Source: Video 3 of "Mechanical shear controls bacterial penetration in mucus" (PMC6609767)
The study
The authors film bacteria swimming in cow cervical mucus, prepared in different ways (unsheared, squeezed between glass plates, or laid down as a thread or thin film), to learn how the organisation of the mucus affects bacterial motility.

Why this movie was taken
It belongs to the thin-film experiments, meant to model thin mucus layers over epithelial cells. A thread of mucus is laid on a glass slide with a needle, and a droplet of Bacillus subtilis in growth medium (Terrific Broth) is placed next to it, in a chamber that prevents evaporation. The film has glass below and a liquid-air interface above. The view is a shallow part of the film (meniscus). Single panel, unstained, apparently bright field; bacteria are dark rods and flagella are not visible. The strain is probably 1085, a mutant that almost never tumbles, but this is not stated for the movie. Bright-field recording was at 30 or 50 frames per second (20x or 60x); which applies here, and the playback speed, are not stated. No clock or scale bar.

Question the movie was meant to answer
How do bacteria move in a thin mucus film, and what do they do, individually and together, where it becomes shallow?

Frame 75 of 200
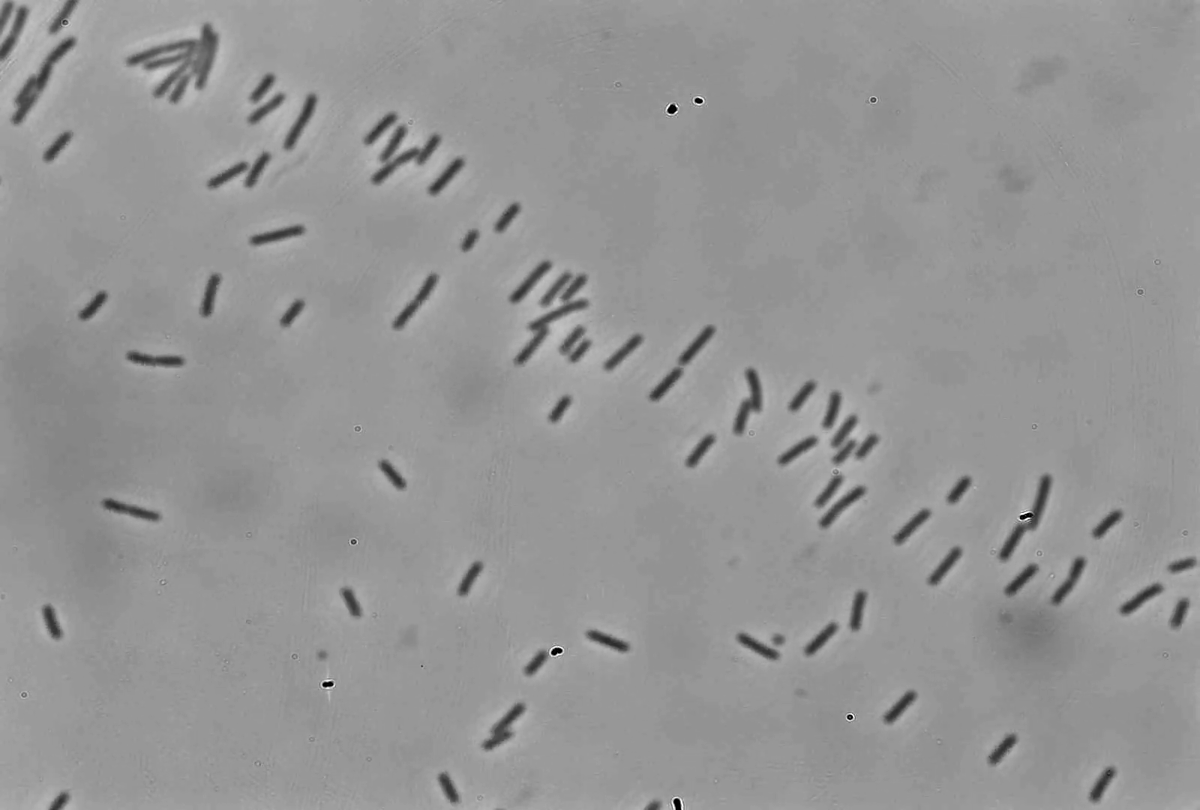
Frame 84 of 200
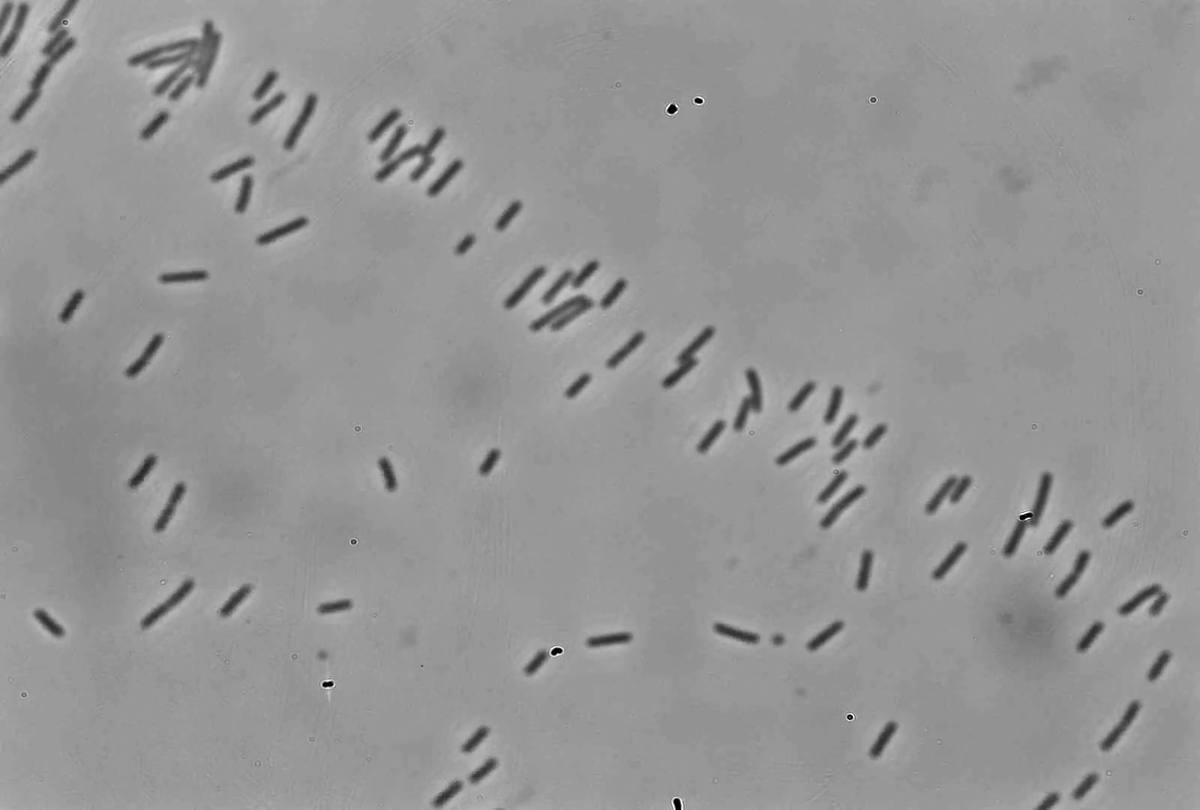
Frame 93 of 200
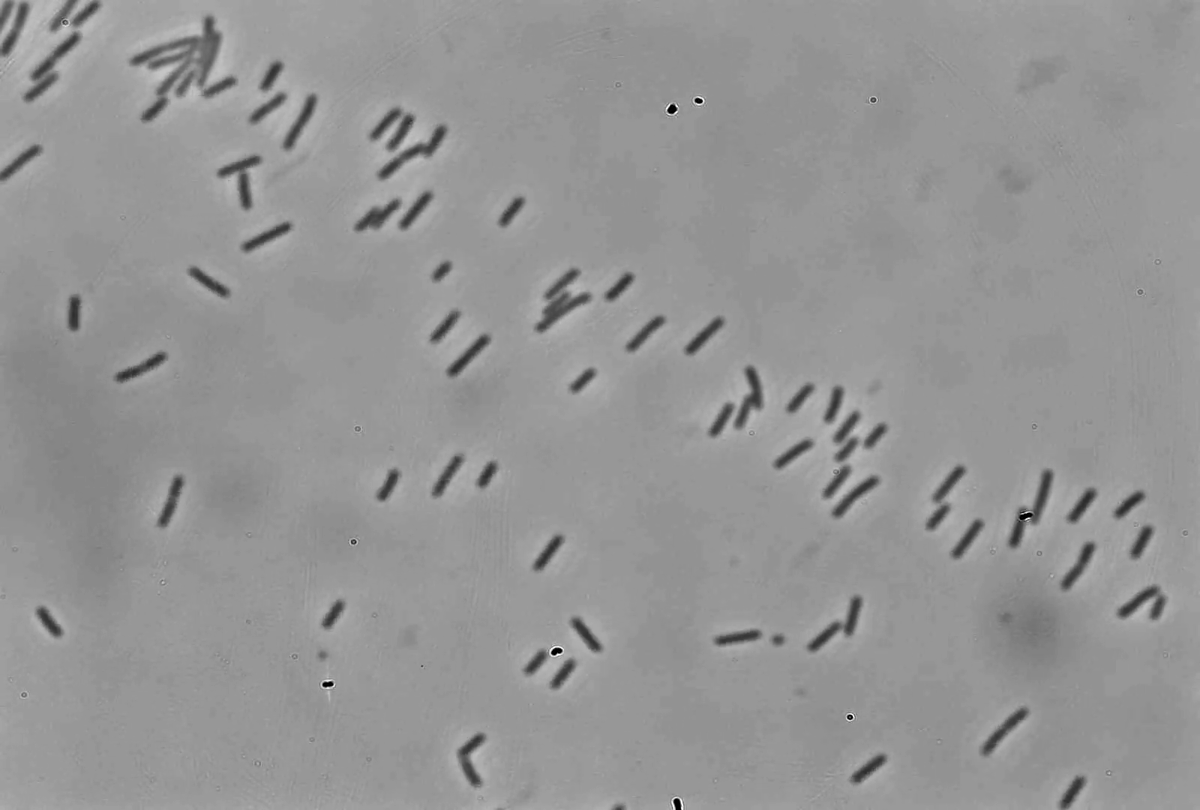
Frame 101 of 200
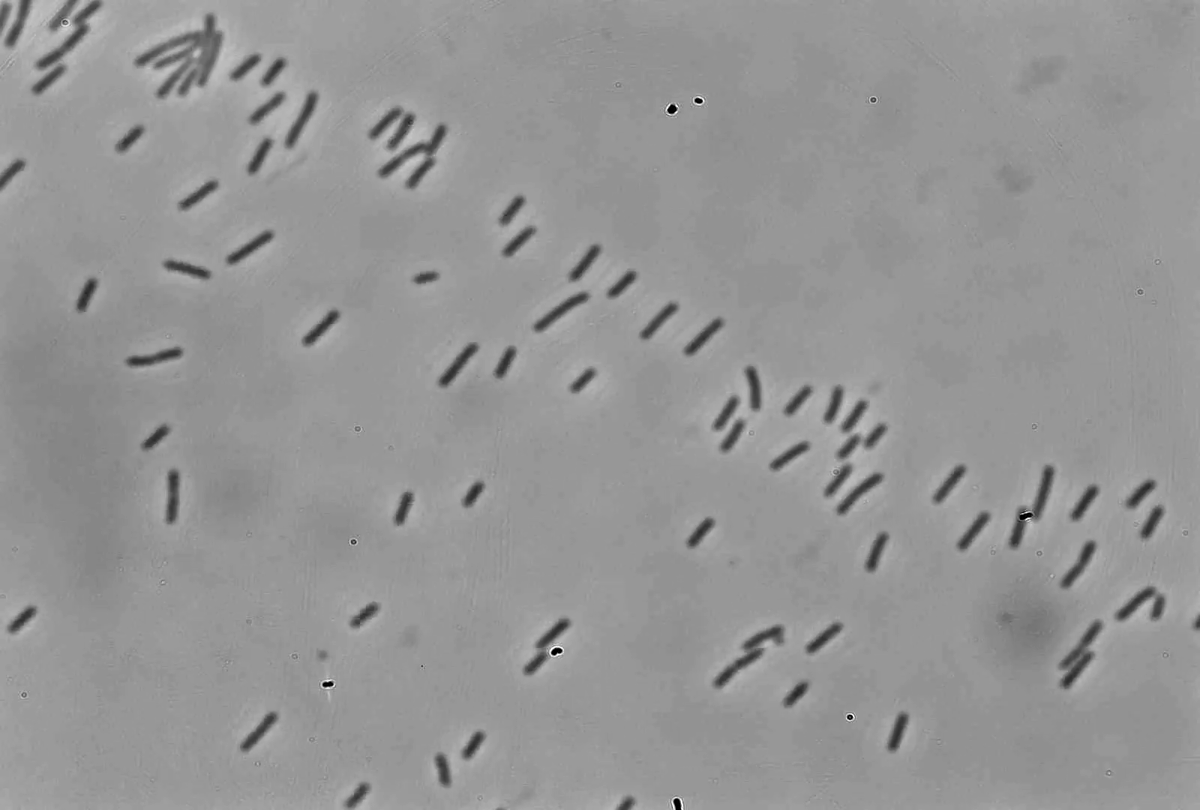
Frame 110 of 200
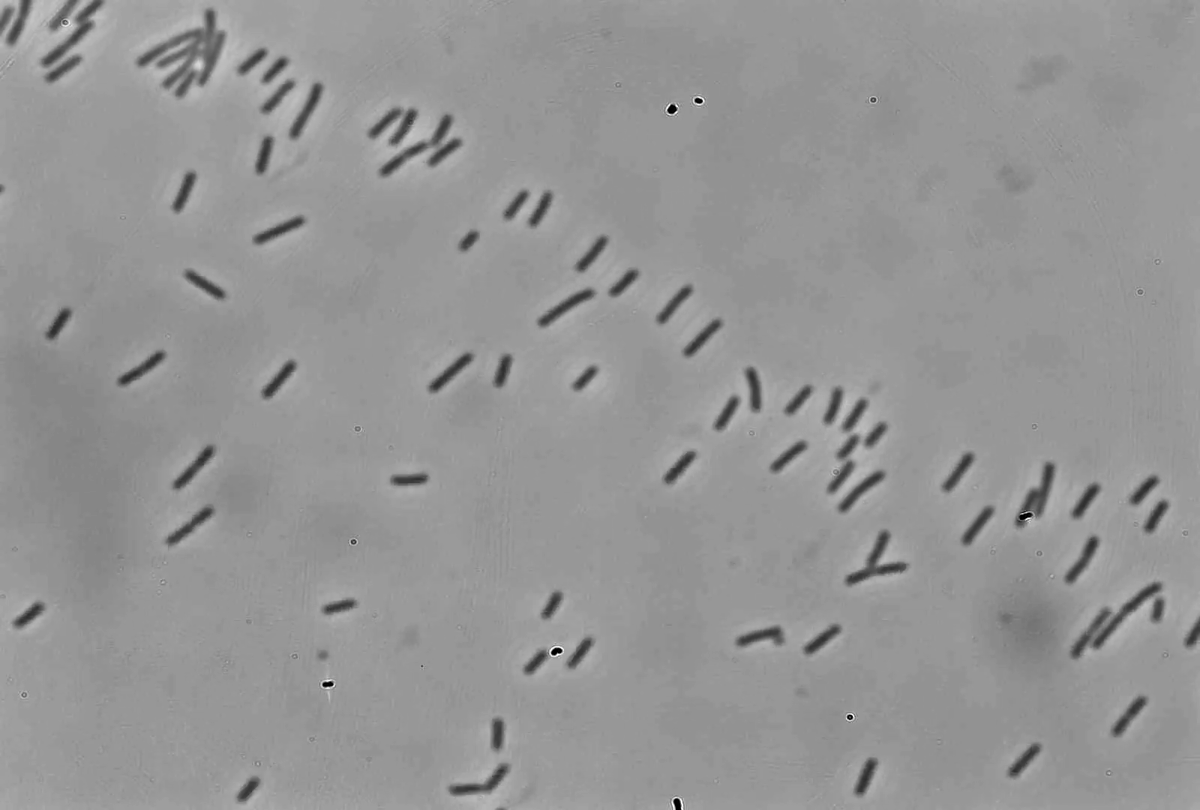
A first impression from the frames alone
A half-length cell shuttles back and forth over the same short path. Its small size lets one cell be followed. It parks near the margin (frames 74-86), retreats by about one ordinary body length (97-103), and returns to almost exactly the same outer spot (110-131). It then goes back (137-148), out (154-165, not quite as far), back (170-177) and out again (182-200). The path runs roughly along the shared axis and the cell pivots on the way. The notes treat such cells as parked, retreating or anchored, not as one cell repeating a cycle. The centre moves farther than the cell's own length, so rotation about a fixed point on the body cannot explain it. It could be on a long elastic leash (a flagellum or mucin strand), or reverse repeatedly between two soft obstacles. Either is inference, and the contact sheets sample only every few frames.

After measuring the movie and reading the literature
A trapped short bacterium repeatedly retraces one lane
In a thin mucus film one very short bacterium stayed within a space about two and a half times its own length, made five passes along nearly the same narrow line, and then left that line as a neighbour swam past.

What cannot be decided comes first: flagella and mucin are invisible and the frame rate is unknown, so the cause of this motion is untested. The finding is 1 cell in 1 movie.

In the shallow edge of a mucus film most Bacillus subtilis arrive, stop and swim away. The first reader noticed one unusually short cell going out and back over the same path. That is real. The cell was followed in every frame from 74 to 200 with constant size, so different short cells are not replacing one another. Five of its six moves follow one line: its centre ranges over 71 px, about two and a half of its own lengths, with 2.6 px of sideways spread through frame 176. It returned once to almost exactly the same outer spot; the next outward trip fell short; the last, as a fast neighbour passed, went 15-18 px to one side.

The motion is darts and rests. Speed is highest mid-path and low at both ends, including a 20-frame rest at the outer end. Four of six darts have no fast neighbour within 60 px; two do. Its velocity does not follow surrounding cells or the field as a whole, and a parked neighbour drifts smoothly outward meanwhile. Being carried by fluid or a moving film edge is therefore unlikely as the whole cause. A fixed pivot on the body is excluded.

At the outer end all three departures occur without turning, as expected for backing off. At the inner end only one of three returns clearly lacks a half-turn; the other two may be turns, but the frames are too sparse to tell. Returns were clearly faster in only one of two out/in pairs, so the paper's tunnel effect is not demonstrated here. A simple spring fits poorly, yet a slack leash is not excluded: the cell never left a circle of 35 px radius. I favour a motile cell trapped in a short weak channel (about 50%) over a leash (about 35%); both may act.

The source paper reports the ingredients: reversal without turning, retraced tracks, and cells that look tethered; its Fig. 4 shows two cells with one bounce each. Jammed smooth-swimming E. coli also reverse repeatedly. What remains new is several passes by one cell on one line. None of four other confined cells here does the same, and the other movies cannot test it. It is a neat single example of a known behaviour.

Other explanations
1. Slack or elastic leash (flagellum or mucin strand), about 35%. For: all 127 positions fit in a circle of radius 35 px, while fast cells cross that in about a frame; an inward dart ends in a slow tail (22, 5.7, 3.8, 2.8 px/frame at 134-137); the paper says some cells looked tethered. Against: speed is highest mid-path and low at both ends, with a 20-frame rest at the outer end, so not a simple spring; no clear strand in high-gain averages, weak because flagella are invisible here. No spring model was fitted. A leash plus a channel fits too.
2. Pushed by passing swimmers, about 10% as whole cause. For: 2 of 6 darts (153-154, 177-179) have neighbours moving about 29-41 px/frame within 60 px, and the second is the exit from the lane. Against: 4 of 6 do not; and at 177-179 the neighbour goes inward while this cell goes outward, so it is not simple dragging.
3. Film or contact-line oscillation, about 3%: no correlation with the field average (r = -0.08); neighbour does not oscillate.
4. Different short cells swapped: excluded by the gap-free track.
5. Rotation about a fixed point on or near the body: excluded for frames 74-176; points 10-50 px beyond either end still move by SD 22-33 px along the axis.

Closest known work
Nearest opened: PMC6609767 (source): same cells and film, single reversal on the same track, plus apparent tethering. What is left as new: one cell making 5 passes on the same line with stops at both ends.
PMC7326100 (opened, passages): jammed smooth-swimming E. coli in swarms reverse on average every 2.5 s, flagella rolling to the other end, with or without body rotation. Same: non-tumbling cells reverse repeatedly when blocked and may pivot. Differs: agar swarm, and no single lane between two stops in the passages read.
PMC12205082 (opened, passages): P. putida in agar, runs interrupted by mechanical trapping. Differs: polar flagella; no same-path shuttle in the passages read.
PMC6502825 (abstract opening only): E. coli hopping and trapping in porous media.
PMC7434897 (abstract opening only): Leptospira at a liquid-gel border, switching increased with one end in gel; different motor arrangement.

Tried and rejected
First tracker (16 px search) lost the cell at darts; replaced with 30 px. Turning-point counter had a bug giving zero; corrected, it finds 6 turns. Backward tracking before frame 58 failed because the cell touches the rod. Neighbour-drag and whole-field tests found no correlation; the printed neighbour list includes the target itself, ignored here, and linking may miss some fast cells. Tether search in high-gain averages: no clear strand. Field-mean velocity has an autocorrelation peak of about 0.27 at 25 frames; equating it with the paper's 8 s would give about 0.3 s per frame, too weak to rely on. Comparison tracks used loose linking and may contain swaps. Not run, call limit reached: spring fit, tracking in other movies, viewing Fig. 2C.

